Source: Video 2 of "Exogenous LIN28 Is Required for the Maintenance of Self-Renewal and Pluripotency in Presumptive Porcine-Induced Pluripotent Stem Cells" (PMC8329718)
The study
The authors make pig induced pluripotent stem cells from fetal fibroblasts with retroviruses carrying human OCT4, SOX2, KLF4 and C-MYC, with or without LIN28, and compare the resulting lines, including their ability to differentiate.

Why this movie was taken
It is one of three matching movies, one per cell line, from a test of spontaneous differentiation, including toward heart muscle. This line, VSMUi001-C, was made with all five factors. Embryoid bodies were formed from 5,000 cells each, plated at day 3 on gelatin-covered coverslips (one per well) and kept in medium without LIF and bFGF. The day of filming is not stated. Single panel, apparently transmitted light with no fluorescent marker; the blue-grey tint is not a reporter. Magnification is given as 40×; no scale bar, clock or frame interval is given. About half of the file's 602 frames are distinct.

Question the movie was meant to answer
Does any part of the plated culture move on its own, and if so where, how much, and with what pattern over time?

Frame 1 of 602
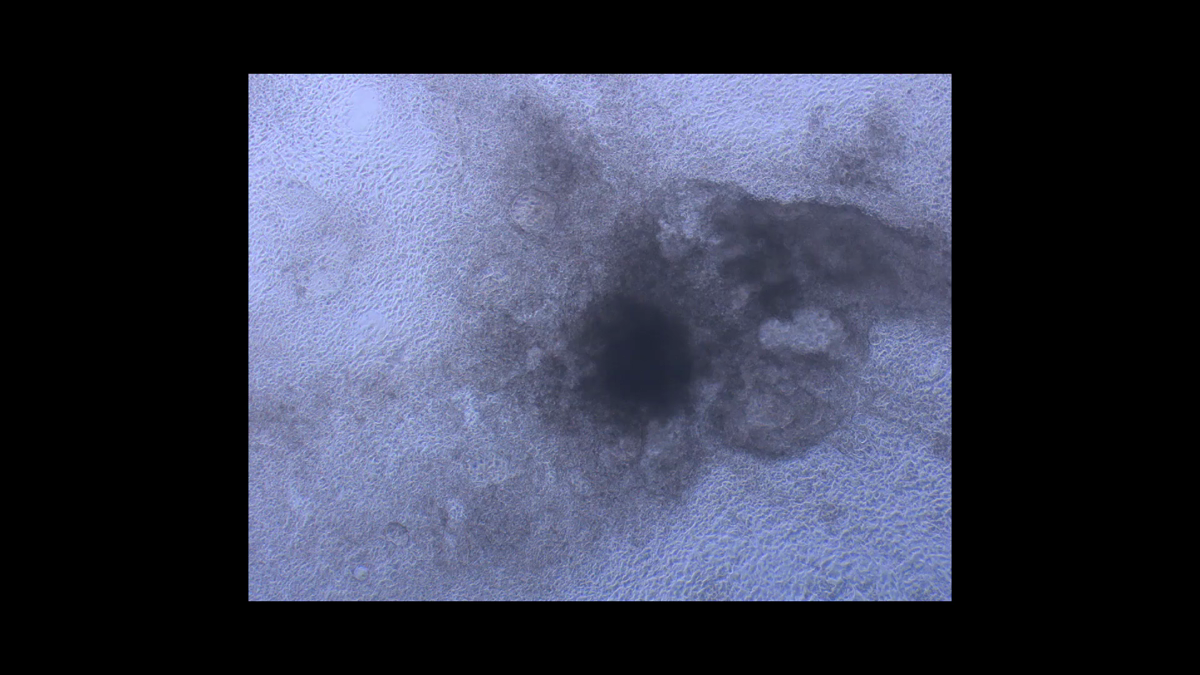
A pig embryoid body has attached to the gelatin and spread into a differentiating outgrowth. Its core is still a multilayered mound too thick to pass light, while thinner shelves and lobes of tissue extend from one side, and a confluent cobblestone sheet, probably epithelial-like or mesenchymal cells, covers the surrounding coverslip. Pale, rounded areas within the outgrowth could be thin spots or fluid-filled cysts, which are common in embryoid bodies.

Without LIF and bFGF, the signals supporting pluripotency fall away, and in other pluripotent lines cells in such aggregates signal to one another and enter mixed germ-layer fates. Some mesoderm may become cardiomyocytes. These fire spontaneously: membrane depolarization lets calcium in, the sarcoplasmic reticulum releases more, and actomyosin sarcomeres shorten, then relax as calcium is pumped away. Gap junctions spread each impulse, so a connected patch twitches together and drags its passive neighbours.

The movie asks whether any tissue here does this. Rhythmic, local, recoiling displacement would point to contractile cells, although smooth or skeletal muscle could also move; whole-field shift would suggest drift. This single frame shows a well-spread, layered culture, but texture alone identifies neither cardiomyocytes nor contraction, and the reprogramming factors' silencing cannot be judged.

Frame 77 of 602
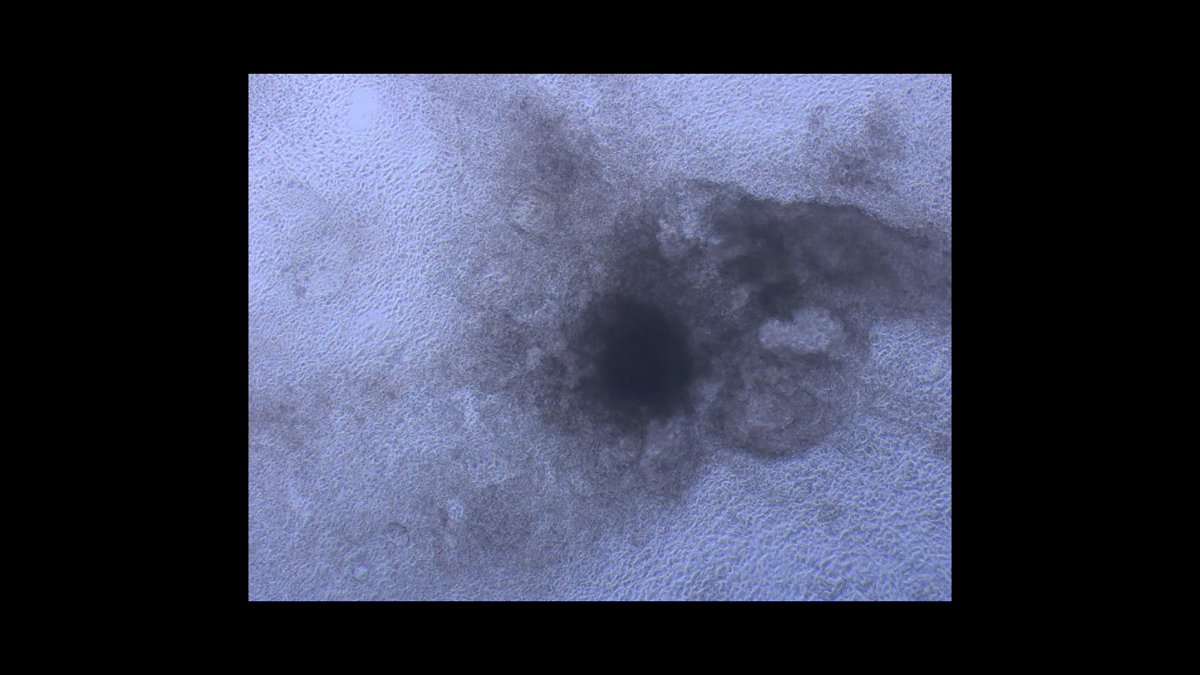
Two separate groups of cells contract and recoil within this interval, so the outgrowth contains spontaneously active contractile tissue. The dense patch in the arm, beside the small cyst, shortens first: at about frame 43 tissue on either side of it converges, it becomes darker and more compact, and by about 55 it has let go. The core follows. At 61 the large pale area's core-facing edge moves toward it, by 67 tissue on all sides is drawn inward, and at 73 nearly everything springs back. The tissue between the two sites moves first toward the patch, then toward the core, while the cobblestone sheet stays still.

Converging movement followed by recoil fits actomyosin shortening and relaxation, and neither stage drift nor focus change would reverse the pull locally in this way. Each pull is small, about 1% of the core's width. The cells inside the opaque core cannot be seen, but neighbours moving toward it from every side place the force in or under it. The pale area moving first probably means that the core's impulse begins on that side. One beat from each site cannot show a rhythm, and cardiac muscle is likely but not identified.

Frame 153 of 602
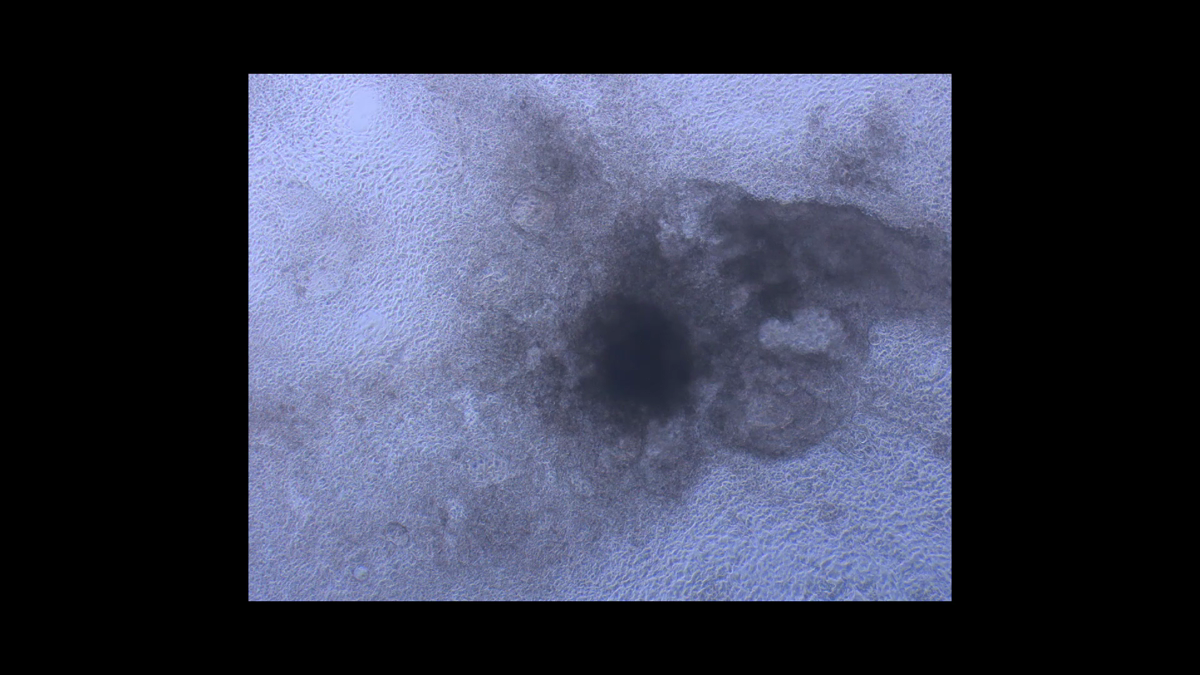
Both contractile sites beat again, this time almost together. The patch in the arm shortens at about frame 127, 84 frames after its first contraction. At 133, with the patch still short, the core pulls in the large pale area's near edge, the rounded lobe, the fold beneath it and the tissue on its opposite side. The core is half relaxed by 139 and the outgrowth is back in its resting posture by about 145. The cobblestone sheet takes no part.

The tissue between the sites moves only about a third as far toward the core as in the first beat, as if two muscles were pulling its ends at once. The gap from patch to core has fallen from about 18 frames to 6, so the two probably do not share one impulse with a fixed conduction delay. Two pacemaking groups running at their own rates would explain this; the core returned after 72 frames, the patch after 84. Two cycles are too few to be sure.

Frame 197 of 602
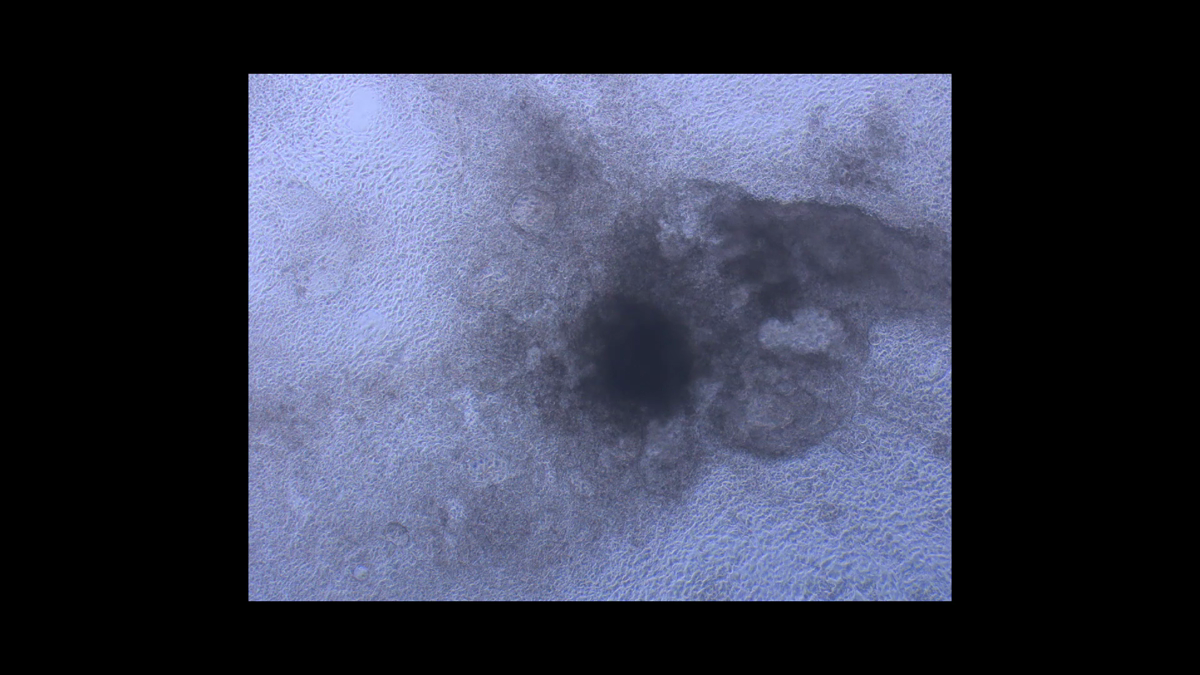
The outgrowth is at rest between beats. From the recoil of the last contraction until frame 197, the core, the fold beneath it, the patch in the arm, the large pale area and the sheet hold their positions, so both contractile groups are relaxed and the elastic layers sit at their unloaded length.

This pause is useful evidence. Contractions so far lasted only about 10 to 17 frames, and the quiet between them is several times longer, as in pacemaker-driven muscle, which recharges its membrane potential and clears calcium before firing again. The stillness also shows that the tissue does not creep or grow measurably over these frames, so the earlier movements were brief departures from one stable posture.

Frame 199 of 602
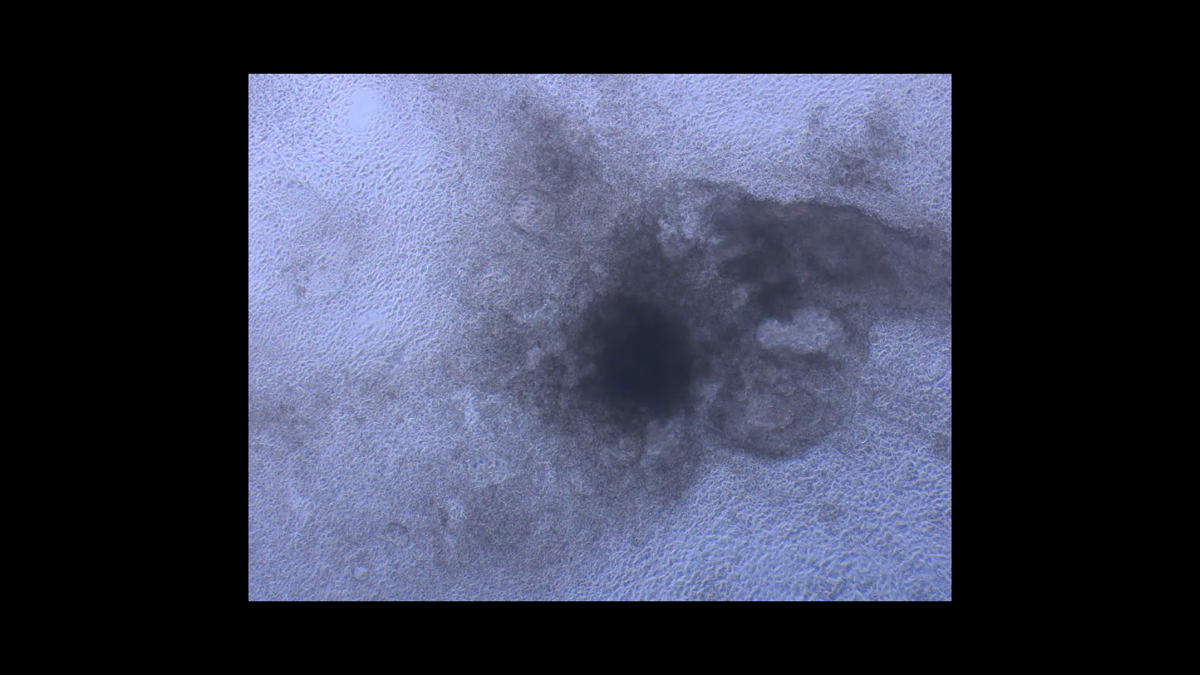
The core contracts again. Within these two frames, the large pale area's near edge, the rounded lobe and the thick tissue beyond it shift toward the core, the tissue between core and arm is drawn down onto it, the fold beneath is pulled up and the tissue on the far side moves in too. Only the cobblestone sheet stays put. Movement inward from every side identifies this as shortening, not relaxation, with the force in or under the opaque mound.

The core last began to pull at frame 133, 66 frames earlier, and the interval before that was 72, so a roughly regular beat is emerging. The pull reaches about one and a half core widths from its centre and fades with distance, as expected when a small muscle drags compliant layers held down by their attachment to the gelatin. The patch in the arm does not shorten; it is merely tugged slightly toward the core. A cardiomyocyte cluster is the likeliest source, though other spontaneously active muscle could do the same.

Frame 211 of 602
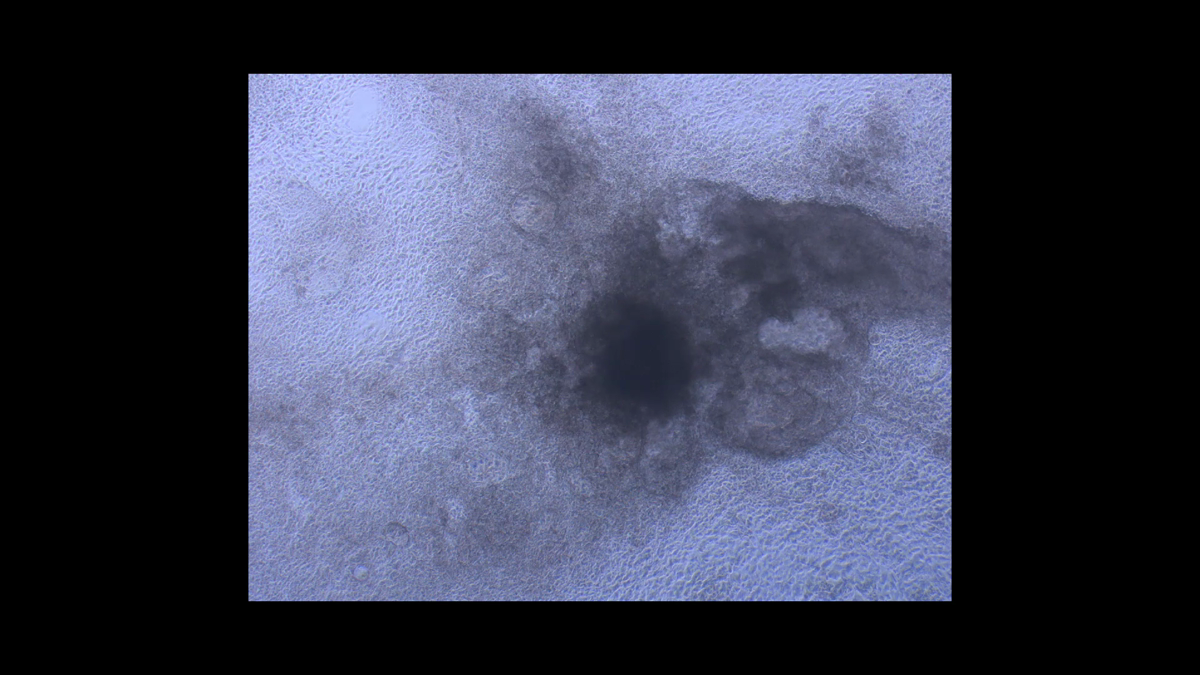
The core relaxes and then the patch in the arm contracts. The tissue around the core stays drawn in through about frame 204, springs roughly halfway back at 205, and has nearly regained its resting position by 211. The large pale area's edge moves away from the core as part of this recoil. At 211 the patch becomes darker and more compact, the layers on either side of it close in, and the tissue between patch and core is pulled toward the patch, away from the core.

The patch darkens because shortening cells bunch together and block more light. It last contracted at 127, so 84 frames again separate its beats, whereas the core's have been 66 to 72 apart. This time the patch follows the core instead of leading it, which strengthens the idea that the sites fire independently, although a weak electrical link remains possible.

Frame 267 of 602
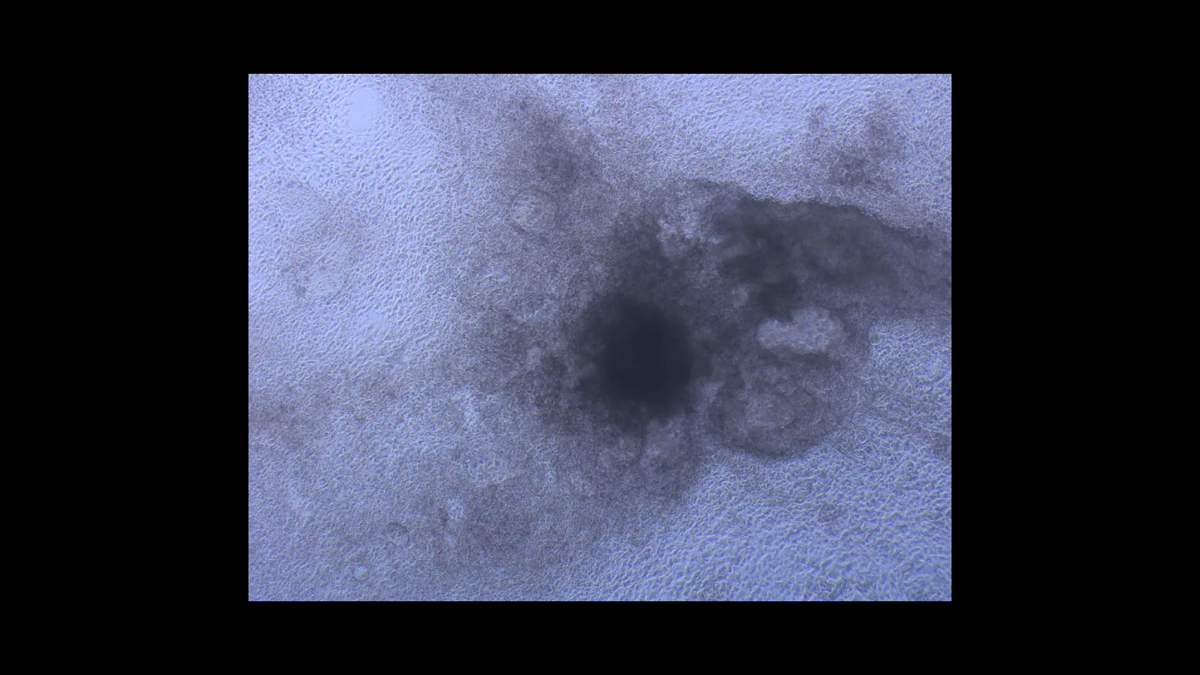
The patch in the arm relaxes, the whole outgrowth rests, and then the core begins its next beat. The patch stays shortened until about frame 222 and lets go at 223, with a small remaining shift that fades by about 241. The tissue is then still until 265, when the large pale area's near edge and the lobe beside it move toward the core and the tissue on the arm side starts to follow.

The core side of the pale area leads again, as in the first beat, while the opposite side and the fold have barely moved. Excitation probably starts in that flank of the core and spreads across it, though softer tissue there could also yield sooner. The core's interval is 66 frames, in line with 72 and 66 before it. The patch's frame 211 posture was shortening and its loss here is relaxation; it is not the same muscle as the core seen in another phase.

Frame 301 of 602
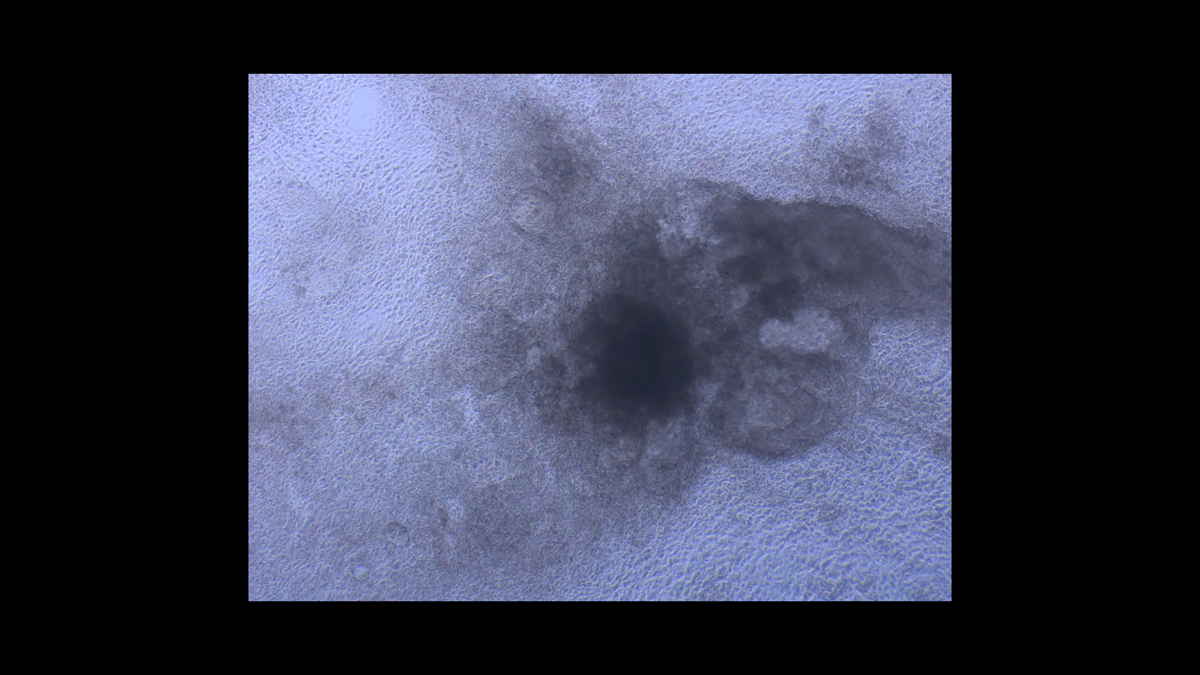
The core completes its beat, rests, and the patch in the arm contracts at the end. At frame 271 the tissue on the arm side of the core, the fold beneath it and the tissue on its far side reach their greatest inward shift, while the large pale area, which moved first, is already returning. By 277 nearly everything has recoiled. The outgrowth then lies still until 301, when the patch darkens and its neighbours converge on it.

The pale side rising and falling ahead of the rest supports a contraction that travels across the core, as an impulse passed between cells through gap junctions would. The patch's interval is 90 frames, close to its earlier 84 and 84. It fires long after the core has relaxed and without any new core movement, so it must hold its own pacemaker cells rather than wait for the core.

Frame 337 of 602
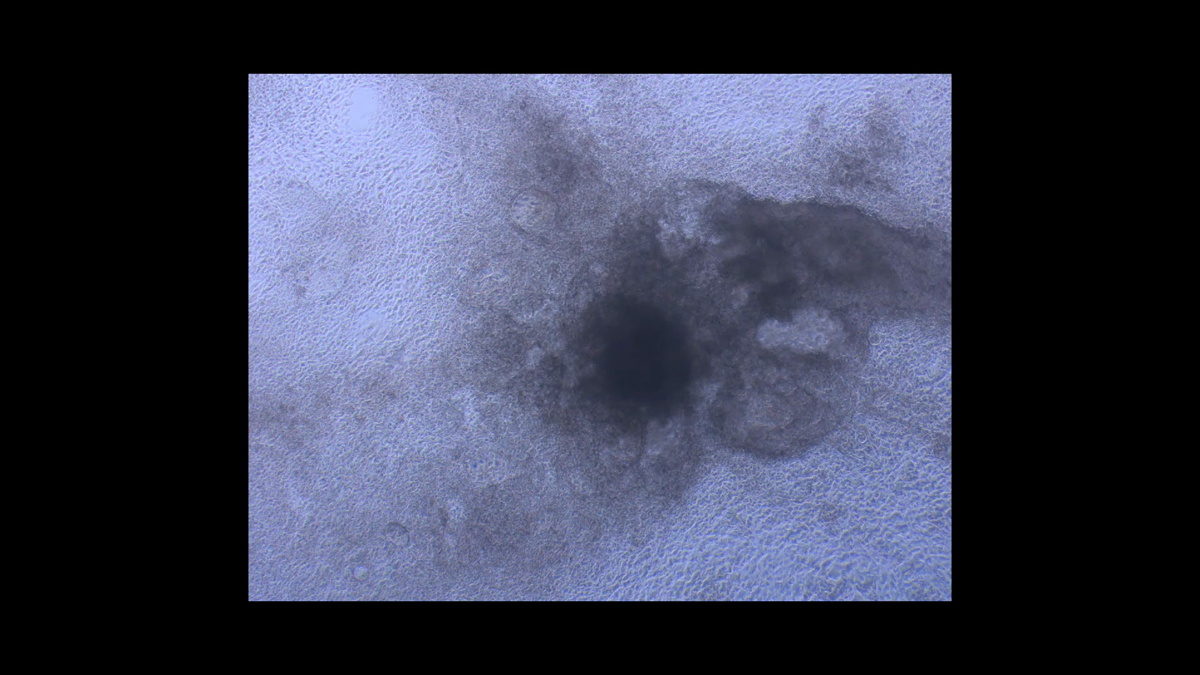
The patch in the arm relaxes, and after a pause the core beats. The patch eases at frame 307 and is near rest by 313, becoming diffuse as its cells lengthen and spread the layers again. Nothing moves until 337, when the large pale area's near edge, the lobe, the tissue between core and arm, the fold and the core's far side all shift toward the core together.

The core's interval is 72 frames, within its earlier range of 66 to 72. The whole rim moves in the same image here, so the contraction crossed the core faster than the movie renews its picture, about every six frames. The patch again only leans passively toward the core. The two sites therefore act as separate units, each with its own brief shortening and long rest.

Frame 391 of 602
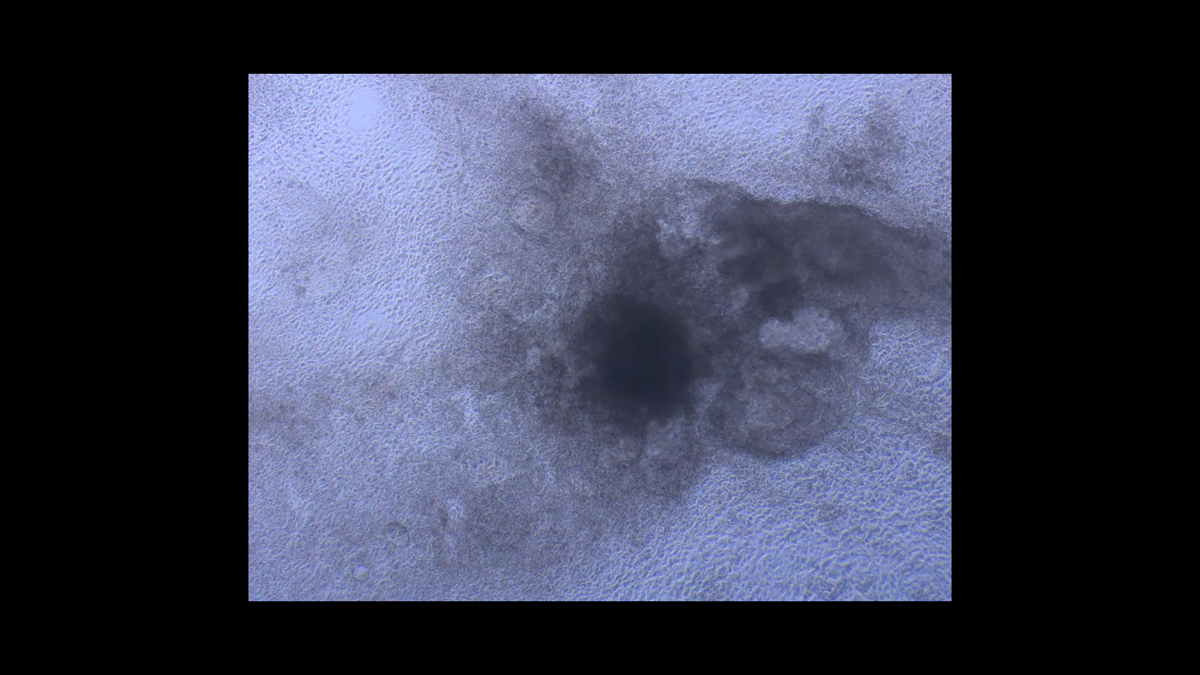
The core relaxes, the outgrowth rests, and the patch in the arm contracts at the end. The tissue around the core stays drawn in through about frame 342, is partly released at 343 and is back by 349. Both sites are then quiet for about 40 frames. At 391 the patch darkens and becomes compact, and the tissue on the core side moves toward it.

This is the patch's fifth beat, and the intervals of 84, 84, 90 and 90 frames point to a steady pacemaker of its own. The core, beating every 66 to 72 frames, has slipped steadily against it: the patch has fired just before, just after and midway between core beats. Strongly coupled heart muscle would keep a fixed delay, so non-conducting tissue probably separates the two groups. Mechanical tugging through the shared layers is visible, but it does not appear to trigger either one.

